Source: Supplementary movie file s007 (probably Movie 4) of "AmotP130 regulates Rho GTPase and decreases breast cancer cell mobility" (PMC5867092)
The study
The authors change the level of AmotP130, an actin-associated form of angiomotin, in human breast cancer cell lines. They knock it down in MCF7 cells and overexpress it in MDA-MB-231 cells by lentivirus, then compare cell shape, actin, adhesion and movement.

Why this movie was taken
It is one of a set comparing cells with different AmotP130 levels. From the file order it is probably an MDA-MB-231 cell overexpressing AmotP130, but the file has no label, so this is unsure; it could be MCF7, MCF7 knockdown or unmodified MDA-MB-231. The view is a single greyscale panel that looks like transmitted light, with no fluorescent marker stated. Cells were seeded sparsely on a dish and imaged at 20× every 15 min; the printed clock runs from 0 to about 14 h 45 min over 60 frames. Scale bar 50 µm.

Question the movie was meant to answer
Does the cell form pseudopodia, when and where on the cell, and how does its shape and position change over time?

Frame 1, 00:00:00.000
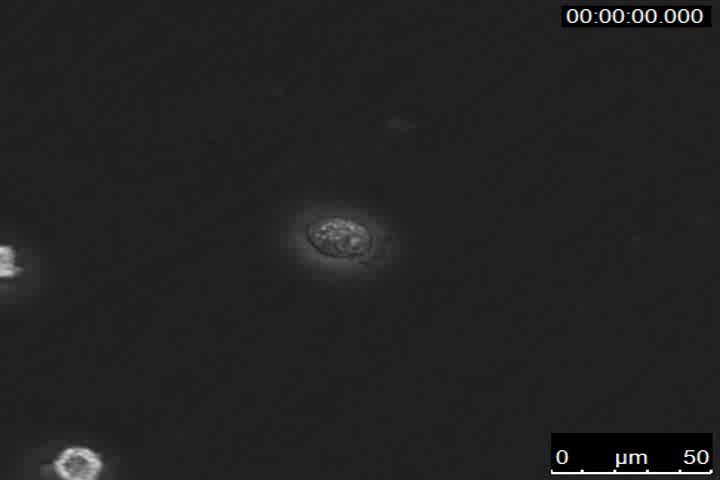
A single breast cancer cell sits isolated on the dish, so its shape depends on its own actin cytoskeleton and its grip on the substrate, with no neighbour touching it. In crawling cells generally, Arp2/3-driven actin polymerisation pushes out a thin lamella or pseudopod, integrin adhesions anchor it, and myosin contraction pulls the body forward and frees the rear. AmotP130 binds F-actin, and in other work it links actin organisation to polarity and Hippo–YAP signalling, so altering its level could change where protrusions form and whether they persist. The movie tests this through shape and position alone; no label reports actin or AmotP130, and the cell's identity, perhaps an overexpressing MDA-MB-231, is unconfirmed.

At the start the cell is compact and barely spread, an oval of roughly 20 by 13 µm with a granular interior, probably vesicles and organelles packed around a nucleus that cannot be made out. Most of its margin is smooth, but a faint, thin fringe lies along one end, which may be a first lamella or retraction remnants. No clear pseudopod exists yet. Two other cells or cell remnants nearby are rounder and more refractile, suggesting weak attachment, division or death; one frame cannot decide.

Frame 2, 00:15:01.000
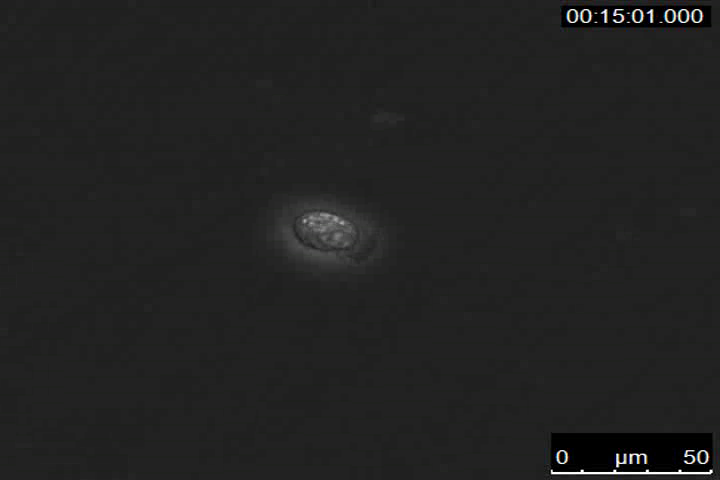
The cell has held its place and its compact oval shape, about 20 by 13 µm, so it shows no net crawling over these 15 minutes. It appears displaced by about 5 µm, but faint marks on the dish shift by nearly the same amount and direction, so this is field drift rather than migration. The thin fringe persists at the same end and now looks slightly more distinct, reaching a few micrometres past the body. A persistent one-sided fringe fits a small, actin-supported lamella better than passing debris, but retraction remnants or a change in focus could look alike, so it is not yet a clear pseudopod.

The round, refractile body near the lower edge has gone, although drift alone would have left it in view. It was probably a loosely attached or dead cell that floated off, making division an unlikely explanation for its rounding. The other body's loss is less informative, since drift may have carried it out.

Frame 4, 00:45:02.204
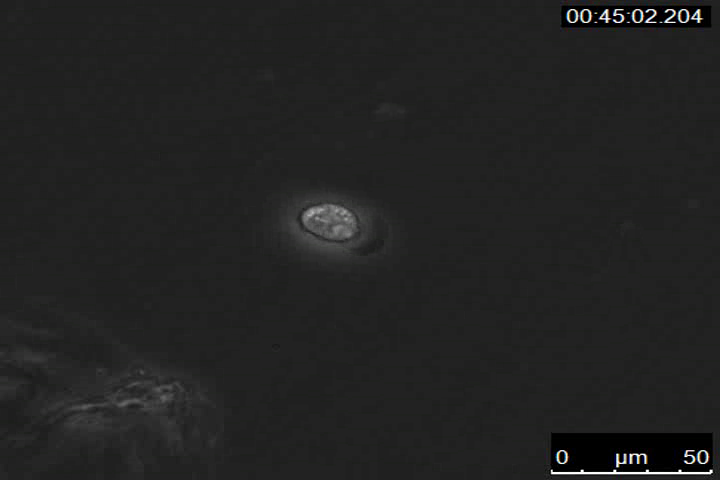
The cell is probably spreading a small, flat lamella from one end while its body stays put. The faint, ragged fringe has become a smooth dark crescent by 30 minutes and is broader and clearer at 45. It now reaches about 8 µm beyond the body, against roughly 6 µm before. The halo suggests phase contrast, in which a thin, dark, smooth-edged sheet fits flattened cytoplasm better than the retraction remnants considered earlier, though focus may add to its clarity. Branched actin assembly probably drives it, but nothing here reports actin.

The rest of the margin stays smooth and the body slightly compact, about 18 by 12 µm, so protrusion is confined to one side. The cell again shifts with the dish marks, so there is no net migration: the lamella has not yet pulled the body forward, perhaps because adhesion or traction is still weak.

The large fibrous mass that appears only at 45 minutes is probably drifting debris, not growth from this cell.

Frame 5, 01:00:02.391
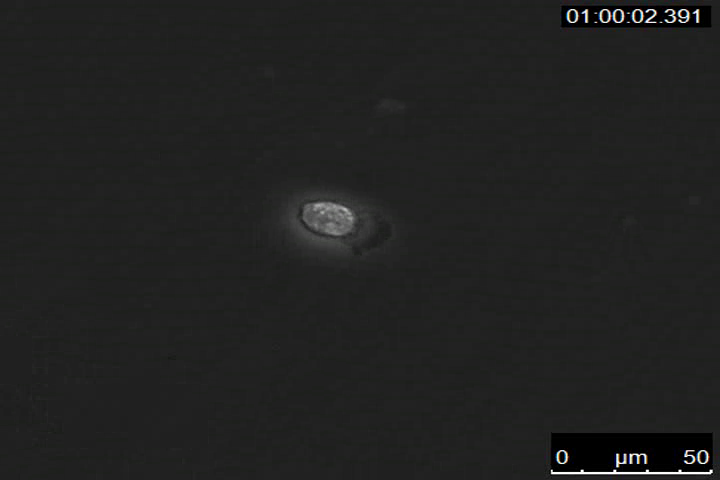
The cell is extending its lamella into what can now fairly be called a pseudopod: the thin, dark sheet reaches roughly 11 µm beyond the body, against 8 µm at 45 minutes, still from the same end. Its edge has changed from a smooth crescent to a broader, uneven front with a small corner on one flank. That would fit local actin assembly and new adhesions holding some parts of the edge while others lag, although neither is labelled. An average gain of about 3 µm in 15 minutes is slow, and could hide faster cycles of protrusion and retraction between frames.

The body is slightly narrower and its opposite end more tapered, perhaps because cytoplasm is moving into the sheet or the cortex is under tension. After allowing for drift of the dish marks, the body has not advanced, so the cell is polarised in shape but not yet migrating.

The fibrous mass has vanished, supporting its reading as drifting debris.

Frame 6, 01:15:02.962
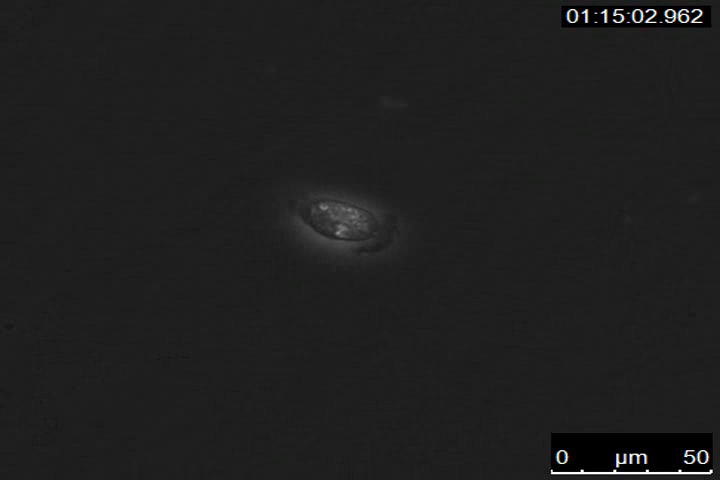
The cell body is now spreading into its pseudopod, the first sign that the protrusion is being used. The body's granular part has lengthened from about 18 to 23 µm, and its front has advanced roughly 6-7 µm while the dish marks barely moved. The pseudopod's outer edge gained only about 1 µm, so its visible width fell to about 6 µm mainly because the body moved into it, not because it retracted. That would fit a sheet anchored well enough for cytoplasm to flow, or be pulled by actomyosin, into it.

The interior is dimmer, with a few bright granules or vesicles standing out, which suggests a flatter cell, although the whole frame is slightly darker. The rear has not followed, so this is elongation rather than full crawling. A faint dark tip now reaches about 3 µm beyond the old rear margin. It is probably a small second protrusion, making the cell less strictly one-sided than before.

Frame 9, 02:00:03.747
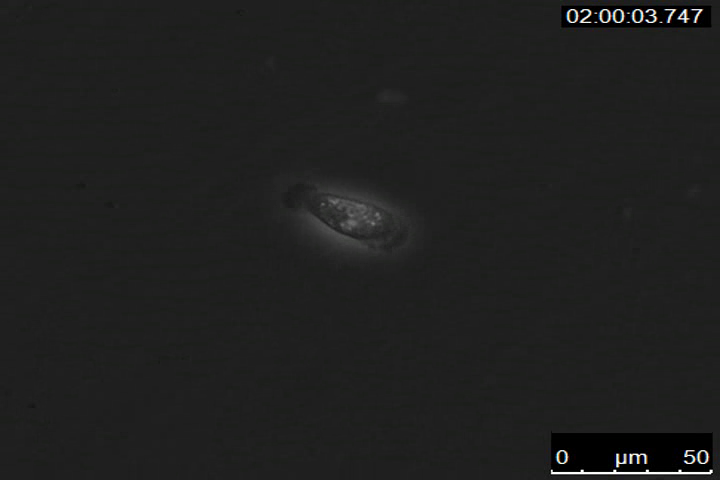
The cell is now protruding from both ends, so it is elongating rather than committing to one front. The small tip at the former rear, tentative at 1 h 15, has proved to be a second pseudopod: it broadens from about 3 to 8 µm by 1 h 30, looks fainter at 1 h 45, and at 2 h is a dark, rounded fan joined to the body by a narrow neck.

The first pseudopod persists as a thin, uneven sheet whose edge has moved out about 3 µm, and the body has moved roughly 3 µm toward it after drift correction. The second fan's outer edge has gained only about 2 µm, so its length partly reflects the body withdrawing from it. Overall the cell has lengthened from about 35 to 41 µm.

Both ends probably grip the dish, with actin assembly spreading the sheets and contraction tensing the body and neck between them. Competing ends often slow crawling in other cells, which would fit this small net movement.

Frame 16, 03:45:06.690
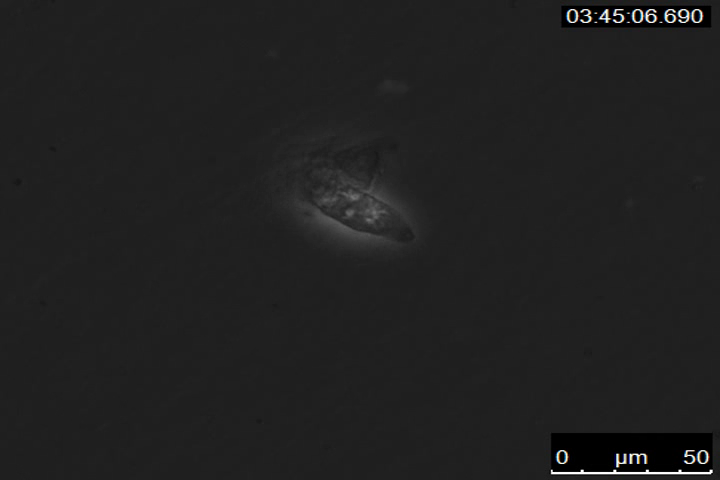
The cell has broken the balance between its two ends: the second pseudopod, at the former rear, has become the dominant protrusion. It is still a fan about 10 µm long at 2 h 15, but by 2 h 30 it is a thin, folded sheet about 30 µm across whose edge has moved out by 7–14 µm, roughly 0.5–0.9 µm per minute. A burst of branched actin assembly with fresh adhesion probably drives it, and the folds suggest ruffling where adhesion is poor. Fibrous debris like the mass seen at 45 min could also have caught on this end: a straight line some 40 µm long beside the sheet at 3 h could be a fibre or the sheet's own edge.

The sheet is then remodelled: its far edge pulls back after 3 h while a flap, triangular by 3 h 45, persists along one flank. Granular cytoplasm moves into its base, lengthening the body toward the new front, which favours the cell's own sheet over debris alone. The first pseudopod shrinks to a knob, briefly becomes ragged again, then tapers to a tail-like tip.

The cell is thus probably reversing polarity, so the first front was only provisional. The tapered tip has not withdrawn relative to the dish mark, so the cell has not crawled away yet.

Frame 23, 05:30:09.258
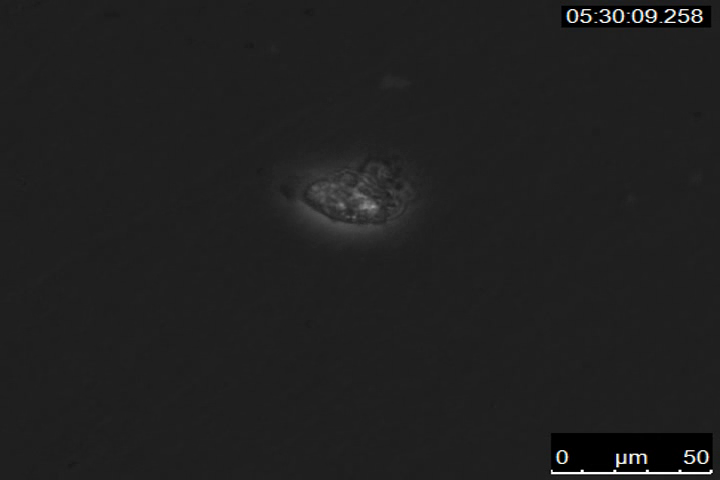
The cell has not completed the polarity reversal suggested earlier: its new front shrinks, and protrusion concentrates along one flank. By 4 h 30 the broad sheet has become a blunt, dark tip, while the flap beside it thickens into an uneven, ruffled mass. At 5 h two ring-like bodies, about 6 µm across, sit on this flank, giving way to folds by 5 h 15. They could be blebs, curled ruffles or large fluid-filled vesicles. Such rapid turnover fits active membrane and actin with little stable adhesion.

The tapered tail frays into a small dark foot at 5 h, then withdraws roughly 9 µm, mostly between 5 h 15 and 5 h 30. The opposite end also draws in, leaving a dark knob ahead of the body with no clear connection, possibly a still-adherent remnant or a very thin tether. Loss of grip plus actomyosin contraction probably compacts the cell. Because both ends shorten and the centre barely moves relative to the dish mark, this is recoil, not crawling.

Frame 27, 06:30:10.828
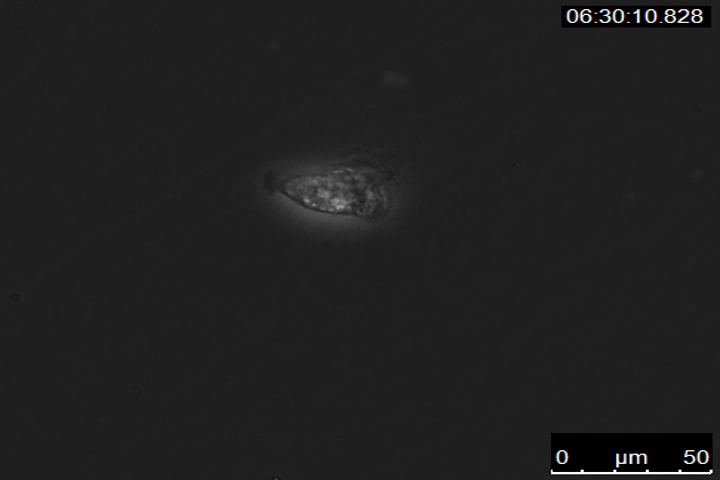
The cell has resumed slow directional movement while its rear repeatedly lets go and takes hold again. The dark knob is rejoined to the body by a taper at 5 h 45, broadens into a small foot by 6 h and ends about 5-6 µm further out. This weakens the earlier idea that it was a detached remnant; it was more likely a still-attached tip on a thin tether. The granular body follows, its centre shifting roughly 5 µm toward that end while the dish marks barely move sideways, which looks like early crawling rather than recoil.

At the opposite end a small dark foot is present at 5 h 45 and 6 h 15 but absent at 6 h and 6 h 30, and it regrows within a few micrometres of its old place on the dish. Each time it is lost the body there rounds and compacts, and each time it returns the body flattens and tapers. This fits repeated cycles of contraction and spreading; the true cycle could be shorter than 30 minutes, because frames are 15 minutes apart. The ruffled flank persists until 6 h 15, then shrinks to faint folds by 6 h 30 as that end draws in 6–8 µm. Firmer grip at the knob, with actomyosin contraction and adhesion release behind, probably pulls the body along, but neither is labelled.

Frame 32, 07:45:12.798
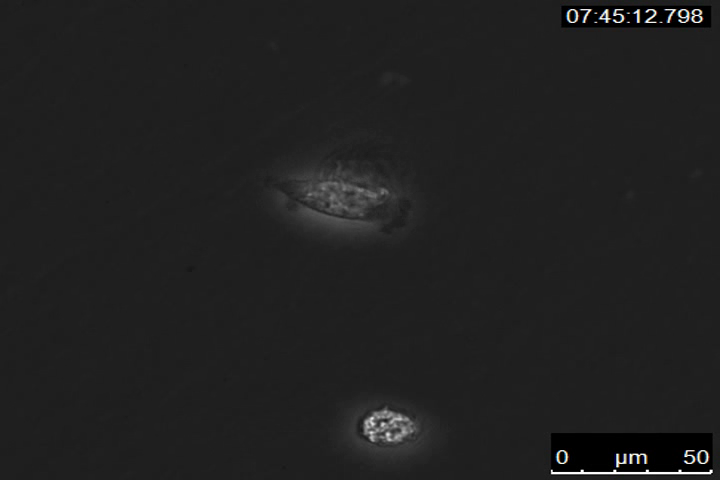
The cell has stalled and is anchoring at both ends again, so the directional movement seen by 6 h 30 did not persist. The tapered tip stays within about 2 µm of its earlier position relative to the dish marks. The opposite end puts out a dark foot by 6 h 45, reaching 6–7 µm past the old margin. Unlike the earlier brief feet there, it lasts to 7 h 15, then becomes small and ragged at 7 h 30 before partly recovering. This suggests firmer but still unsteady adhesion, with the two ends probably pulling against each other.

The ruffled flank re-expands into curved, concentric folds about 15 µm from the body. These fit membrane ruffles raised by actin assembly with poor adhesion, although optical fringes may add to the arcs. A tiny extra foot also appears near the taper.

A rounded, refractile cell enters at 7 h 30 and shifts about 28 µm by 7 h 45. With no visible lamella, it is probably loosely attached and drifting, not crawling, and it is not a daughter of this cell.

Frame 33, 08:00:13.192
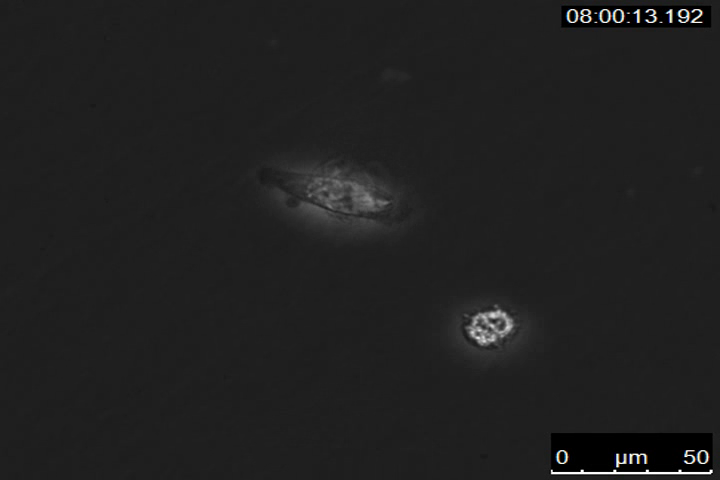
The cell is renewing its grip at the tapered end, while the opposite foot weakens and the body stays almost still. The taper's faint point has become a blunt, dark foot about 3-5 µm further out, joined to the body by a longer, thin neck. The opposite foot has lost its ragged outer lobes and looks smaller and fainter, and the ruffled flank has fallen back to low folds close to the body. The tiny extra foot beside the taper persists. Protrusion is thus probably shifting back toward the tapered end, perhaps as actin assembly and adhesion strengthen there, but a single interval cannot show that polarity has settled.

The rounded cell moves about 45 µm while the dish marks shift less than 1 µm. At roughly 3 µm per minute, without a lamella, it is probably still drifting or rolling. Short knobs or spikes around its margin could be blebs or microspikes, so fast amoeboid movement is less likely but not excluded.

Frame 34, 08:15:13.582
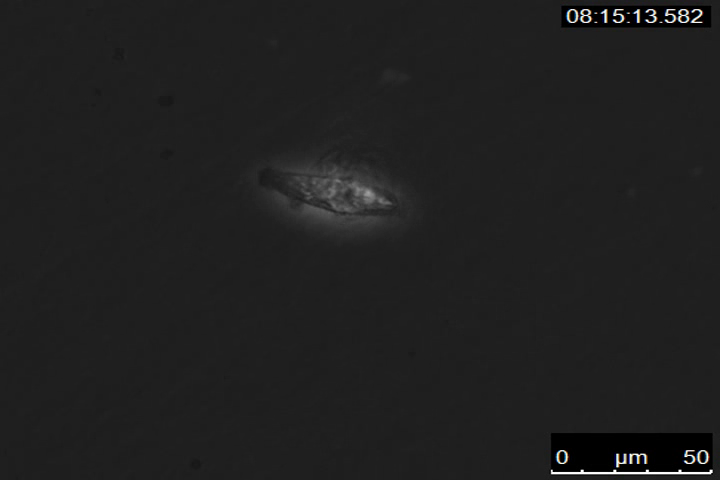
The cell is consolidating its grip at the tapered end and moving cytoplasm toward it. The foot formed there by 8 h stays within about 1-2 µm of its place relative to the dish mark but looks darker and more compact. Granular cytoplasm now reaches about 6 µm further into what was a clear neck, making the body a more continuous spindle. Probably the foot is anchored well enough for contraction or flow to push organelles toward it, though flattening or a focus change could contribute.

The opposite foot has all but gone, drawing that margin in by about 3 µm, and the tiny extra foot has faded. This supports the tentative shift toward the tapered end, but the foot has not advanced, so this is internal redistribution rather than crawling. Faint folds rise again from the ruffled flank, showing that its poorly anchored membrane remains active.

The rounded cell has left the view without a trace, consistent with its earlier rapid drift.

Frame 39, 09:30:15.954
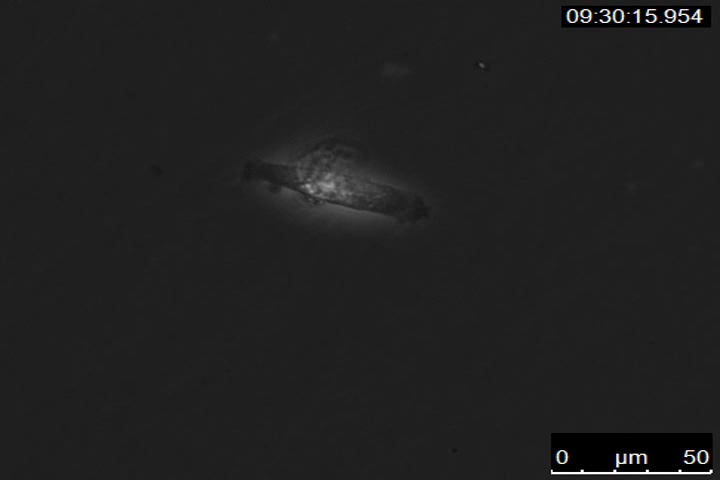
The cell is stretching from both ends again, which corrects the 8 h 15 suggestion that protrusion was shifting to the tapered end. By 8 h 30 that foot has drawn back about 2 µm while the opposite foot, nearly lost before, has re-formed; it advances mostly by 9 h and ends roughly 9 µm further out. The tapered foot then re-extends more slowly, about 5 µm beyond its earlier position. The cell has lengthened from about 46 to 60 µm, and both tips are now ragged with small dark lobes, as if several adhesion sites hold each end.

The cytoplasm is redistributed as this happens. At 8 h 30 the flank folds swell into a rounded bulge that lies about 5-7 µm closer to the tapered end, and bright granular cytoplasm gathers beneath and inside it, against the base of the tapered arm. This is opposite to the main advance, so the cell's contents do not simply follow the leading foot; contraction could have pushed them there. The bulge then persists while its internal folds change. The arms look darker and smoother, probably because they have flattened.

Pulling in opposite directions probably explains the elongation without clear crawling. The tiny extra foot beside the taper is distinct again, so its earlier fading was not a lasting loss.

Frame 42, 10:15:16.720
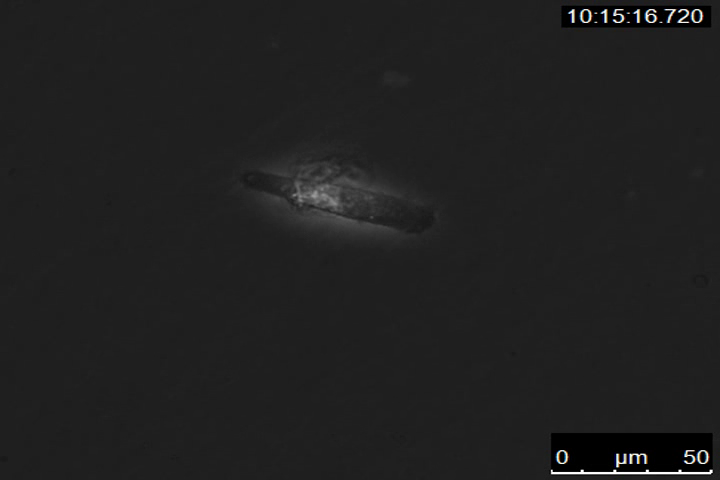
The cell is settling its stretched, two-ended shape rather than choosing a front. After allowing for drift of the dish marks, the tapered tip stays within about 1 µm of its place, while the opposite end creeps out about 2 µm, so the cell only lengthens from about 60 to 62 µm. That end's ragged small lobes fuse into a broad, blunt, smoother margin by 10 h, and the tapered tip also becomes a smoother, rounded knob. Separate adhesion sites have probably been joined by slow spreading, with both ends still holding the body under tension.

Bright granular cytoplasm gathers against the base of the tapered arm, leaving the opposite arm darker and more uniform. Vesicles and organelles are probably being crowded out as that arm flattens, without the cell crawling. The bulge on the flank stays in place but breaks into looser folds, so its membrane is still active. The small foot on the tapered arm has gone by 9 h 45, though tiny lobes and bright vesicles persist at the arm's base.

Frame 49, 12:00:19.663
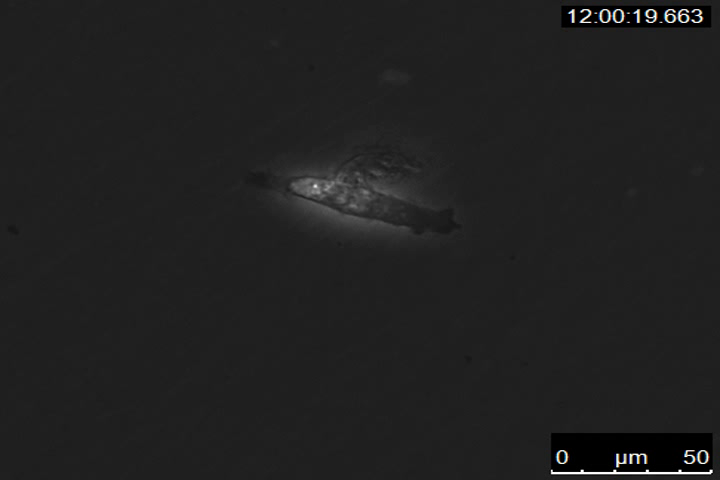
The cell keeps stretching, then abruptly gives way at its tapered end, so the settled two-ended shape described earlier was only temporary. Until 11 h 45 both ends gain ground relative to the dish mark. The tapered arm creeps out about 2-3 µm and broadens, while the opposite end advances 6-7 µm behind a ragged, changing set of small lobes, probably local actin-driven protrusions gaining new adhesions. The cell reaches about 73 µm.

Between 11 h 45 and 12 h the thick cytoplasm withdraws about 17 µm from the tapered arm's former tip. It leaves a compact dark foot on a faint neck; the foot's outer edge has itself drawn back about 4 µm, with faint threads beyond it that are probably retraction fibres. The body behind becomes blunt and brighter, probably thicker. Tension has probably overcome most of the arm's adhesions while part of its foot still holds, which could prepare rear release toward the opposite end, though one interval cannot show this.

The flank folds lift into an arch that moves roughly 12 µm toward the advancing end, joined to the body by a curved strand. From 10 h 45 to 11 h 45 the same wavy strand can be recognised, unlike the folds at 5 h, which were replaced between frames. So it is now a long-lived attached structure, perhaps folded membrane or caught fibrous material, rather than a ruffle renewed by actin.

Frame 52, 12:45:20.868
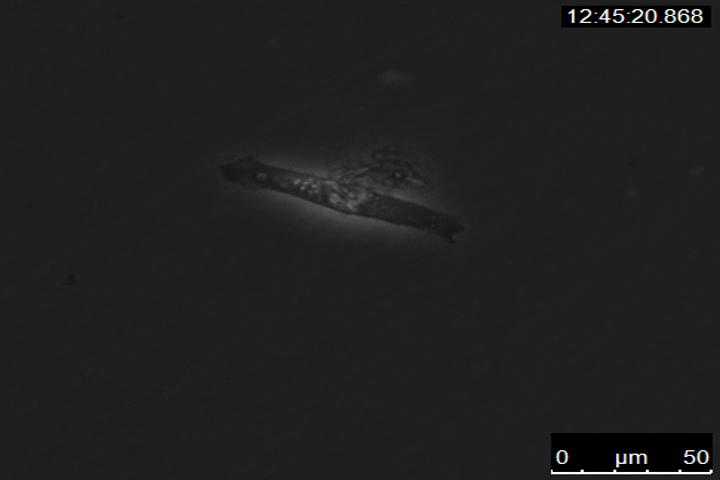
The cell has re-extended its tapered arm rather than releasing it, so the 12 h suggestion of rear release toward the opposite end was wrong: the cytoplasm's withdrawal was brief. By 12 h 15 the arm has refilled almost to its dark foot, which has spread into a ragged fan. The fan then compacts into a blunt knob. The tip advances about 4 µm in the first interval, which only regains the ground lost by 12 h, then about 3 and 1 µm onto new ground, with the dish mark nearly still. Actin assembly and fresh adhesion around the part of the foot that held probably made that recovery possible.

The opposite end gains only about 1 µm, its lobes remodelling into a small fork. The cell lengthens from roughly 69 µm at 12 h to 79 µm, beyond its length before the withdrawal, while its granular middle stays put, so this is stretching, not crawling. Both arms now look dark and even, probably flattened, with bright vesicles kept near the middle and one round vesicle or vacuole near the tapered foot. The flank arch collapses into irregular folds, still attached.

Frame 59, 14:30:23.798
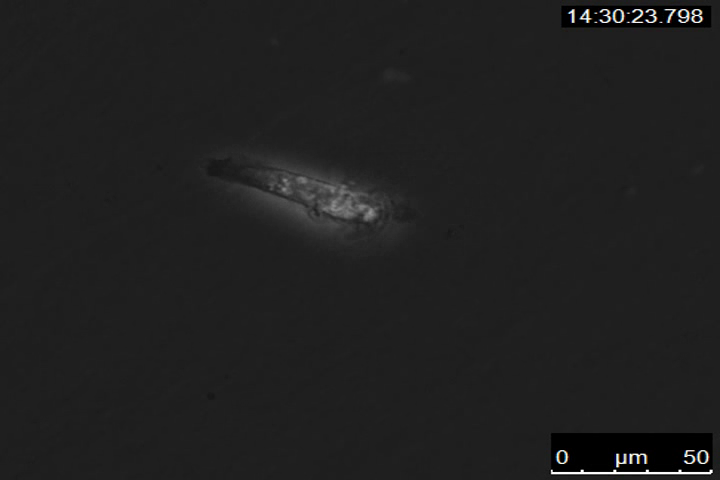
The cell stretches to its longest, then loses its grip at the end opposite the taper. Until 14 h 15 both tips creep outward about 3-4 µm, taking the cell from about 79 to 85 µm, while rounded vesicles spread along its middle and the opposite arm stays dark, probably flattened. The flank folds keep the same loop, dark-ringed spot and tail from 12 h 45 to about 14 h as they slide toward the opposite end, so they are a lasting attached structure, not quickly renewed ruffles.

Between 14 h 15 and 14 h 30 that arm collapses: its thick margin pulls in about 25 µm, leaving a faint stub and dark specks on the dish where its foot had been, probably retraction remnants. The tapered tip holds, and the dish mark barely moves. Adhesion failure under actomyosin tension would explain this rapid recoil; the retracted cytoplasm brightens, probably because it thickens. The flank structure can no longer be recognised, and small loops lie around the margin, either its collapsed remains, slack membrane or blebs.

This could be rear release toward the tapered end, but the granular middle has hardly advanced, so it is not yet crawling. In other interphase cells, partial loss of adhesion itself triggers actomyosin-dependent rounding (PMC10165398), so rounding need not mean division or death, though both remain possible.

